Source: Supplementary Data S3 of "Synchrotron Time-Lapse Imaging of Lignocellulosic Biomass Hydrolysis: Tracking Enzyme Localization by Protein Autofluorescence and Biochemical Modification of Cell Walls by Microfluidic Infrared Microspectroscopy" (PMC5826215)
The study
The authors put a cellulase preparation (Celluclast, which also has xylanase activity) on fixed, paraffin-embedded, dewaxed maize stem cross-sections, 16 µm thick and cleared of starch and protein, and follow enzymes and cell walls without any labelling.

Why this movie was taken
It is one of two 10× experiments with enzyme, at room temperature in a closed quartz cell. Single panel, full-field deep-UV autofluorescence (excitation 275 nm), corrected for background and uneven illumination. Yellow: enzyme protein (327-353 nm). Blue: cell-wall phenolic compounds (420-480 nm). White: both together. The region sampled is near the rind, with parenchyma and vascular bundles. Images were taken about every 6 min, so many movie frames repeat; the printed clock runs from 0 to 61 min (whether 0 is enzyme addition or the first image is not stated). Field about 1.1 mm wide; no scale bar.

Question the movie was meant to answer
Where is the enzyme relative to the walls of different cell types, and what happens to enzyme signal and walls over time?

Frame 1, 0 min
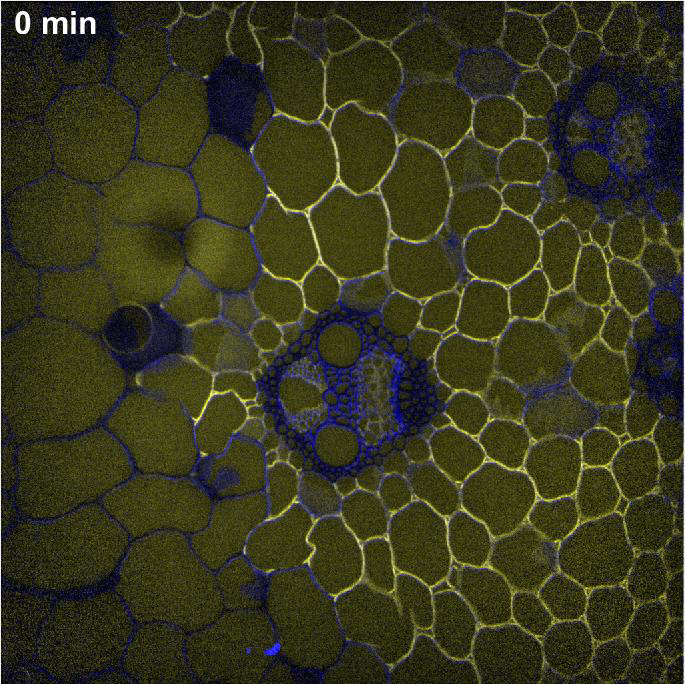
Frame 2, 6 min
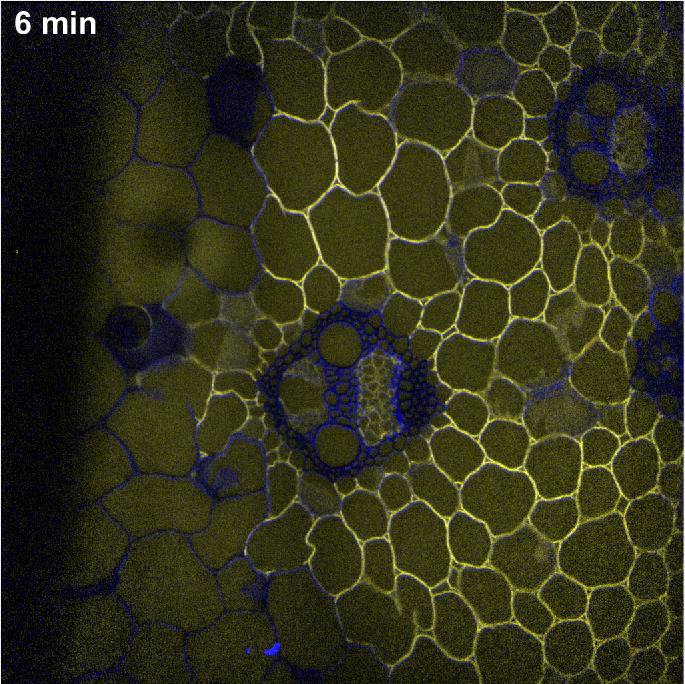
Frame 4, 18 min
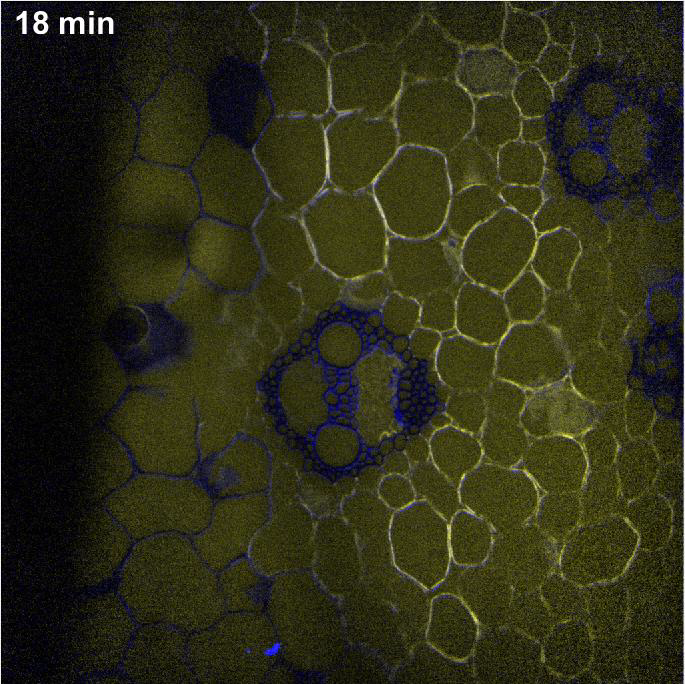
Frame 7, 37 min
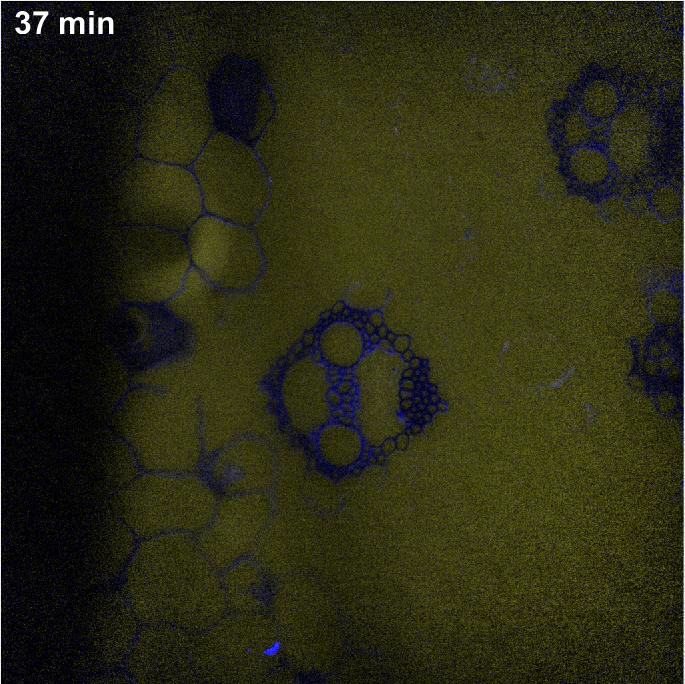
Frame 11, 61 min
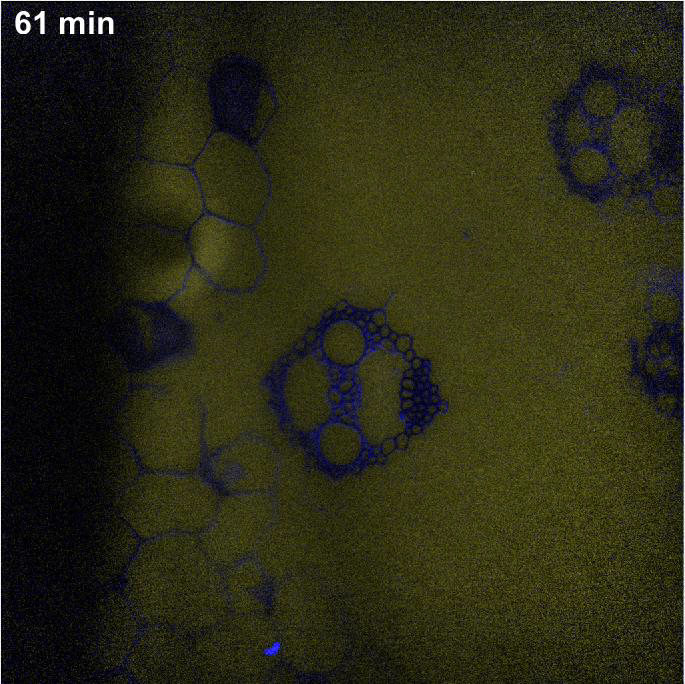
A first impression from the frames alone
Coated walls fail after a lag and then collapse together, rather than slowing from the start. Seen: the coat is near its starting level at 12 min, about two-fifths at 18, about a tenth at 24 and almost none at 31 (values from the notes), while most outlines stay closed until 12 min. Known: bulk lignocellulose hydrolysis usually slows from the start. Inference: a thinning wall may keep its outline until a threshold, when loss of load-bearing cellulose or of connectivity breaks the network, so released tension and newly exposed surface would speed further loss. The collapse could also be partly pieces lifting out of focus.

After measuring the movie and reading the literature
Enzyme coat builds, then coated walls fall apart
On thin maize stem walls, bound digesting enzyme first increases and then disappears over roughly 10 to 15 minutes per wall, staggered across the tissue, as the wall outlines open; loss does not slow from the start, but nothing here shows that walls snap at a threshold.

Some needed tests cannot be run: there is no z-stack, no no-enzyme movie, and no image from the first 10 min of this reaction. A direct width test for wall thinning came out negative.

What is seen is clear for the enzyme. On thin parenchyma walls the coat goes 1.00, 1.18, 0.93, 0.46, 0.11, 0.01 at 0, 6, 12, 18, 24 and 31 min in 216 segments. Closed outlines number 27, 33, 29, 5, 0 and 0. The rise and fall repeat in 2 of 2 other movies. So the first reader's numbers hold, with one correction: the coat builds up before it goes.

The course does not slow from the start. Exponential loss is best in 0 of 194 segments for enzyme and 5 of 194 for the blue wall signal. Yet the failure is neither one step nor simultaneous. A step is best in 2 and 11 of 194, 164 of 194 segments pass through at least two intermediate images, and half-loss times spread over about 10 min.

Does the wall change before it opens? Blue is below 0.9 of its start just before opening in 166 of 201 segments here, 178 of 211 in S2 and 43 of 43 in S5. But uncoated walls fade as well. The early decline is specific to coated walls in S2 only; in this movie it is specific by 18 min, and in S5 it was not shown. Early wall loss is therefore likely but not established by fluorescence here. The paper's infrared is the better evidence: polysaccharide in a pr1 wall is lost slowly, then quickly, while many other traces are near linear.

The proposed cause, a load-bearing threshold with released tension, is untested. Delay in most segments and slight similarity among neighbours allow it. Continued enzyme loading, xylan loss before cellulose and erosion from wall faces would give the same curve (inference). Focus loss is unlikely as the main cause, since bundles stay in focus and 1 of 216 segments returns, but it may account for some late pieces.

Most of this is already in the source paper. Figures 7B and 8B,C plot the rise and fall, the text describes separation and fragmentation, and Figures 9-10 plot the material. It does not time single walls or discuss acceleration. Weakening followed by breakage is in print for stirred fibres, and a slowing course for bulk straw. What remains new is small: coated walls fail gradually and one after another.

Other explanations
(1) Threshold failure with released tension or exposed surface speeding loss (about 20%). For: walls separate then fragment; delay plus fast loss per segment; infrared pr1 speeds up; neighbours resemble each other beyond a smooth field trend in enzyme (residual r 0.20, 0.12, 0.31; p at most 0.004). Against: a step is best for 2 of 194 segments; neighbour similarity also follows from shared walls and cell type and is not significant for blue in S5 (r 0.12, p 0.08). No test here separates this cleanly from erosion. (2) Enzyme loading and release dominate the curve and early wall change is small (about 15%). For: early blue loss equals that of uncoated walls in main and S5. Against: S2, and infrared. (3) Focus loss or pieces lifting (about 7% as main cause; likely for some late pieces). Against: bundle focus stable, 1 of 216, 0 of 214 and 0 of 51 segments return. In S5 the focus index drifts down to 0.88. (4) Bleaching or illumination (about 3% for the collapse itself; a real contributor to early blue decline). The left edge of the main movie darkens strongly and uncoated evenly lit walls keep only 0.46 at the end (0.76 in S2), coated 0.16 and 0.15.

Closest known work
Nearest opened: PMC5826215 (source). Same enzyme curve, infrared course, separation and fragmentation; what is left as new is only per-wall timing (gradual, staggered) and the uncertain blue decline. It cites Luterbacher et al. 2015 for the early enzyme rise (not opened). PMC4169484 (opened in part): hydrolysis weakens walls until force breaks fibres; same weakening-then-breakage idea, but stirred long fibres and no thin-wall time-lapse. PMC4727270 (opened in part): bulk wheat straw gives asymptotic curves, the slowing course the first reader contrasts. PMC7154748 (opened in part): corn stover particles thin, fragment, one side wall collapses over 18 h; before/after. PMC12142349, PMC12870866 (opened in part): time-lapse 3D spruce walls, suitable for a test. PMC4828794 (opened in part): microfibrils peel and new cracks expose sites. PMC4062648 (abstract only): peeling/erosion in pulp fibres.

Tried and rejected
Withdrawn: 'walls thin gradually' (an area/peak proxy suggested it; direct profile widths did not; in S2 widths are unchanged, 55 narrower and 54 wider in enzyme; the S5 width test failed on an array mismatch; walls are near the resolution limit at 10x). Withdrawn: 'bleaching excluded' as an account of early blue loss; uncoated walls fade too in main and S5. Failed measures: a check printed nothing and was split; a check used an edge-contaminated noise floor and was redone in a check. Starting signal does not predict enzyme half-loss (r -0.12, 0.02, 0.06) and weakly predicts blue half-loss (0.22, 0.36, 0.39). Field position explains 42%, 29% and 68% of enzyme half-time variance in main, S2 and S5. In main, 27 of 201 segments keep or gain blue until near opening is not claimed; the counted exceptions are 35 of 201 at or above 0.9, 13 of them above 1.1.

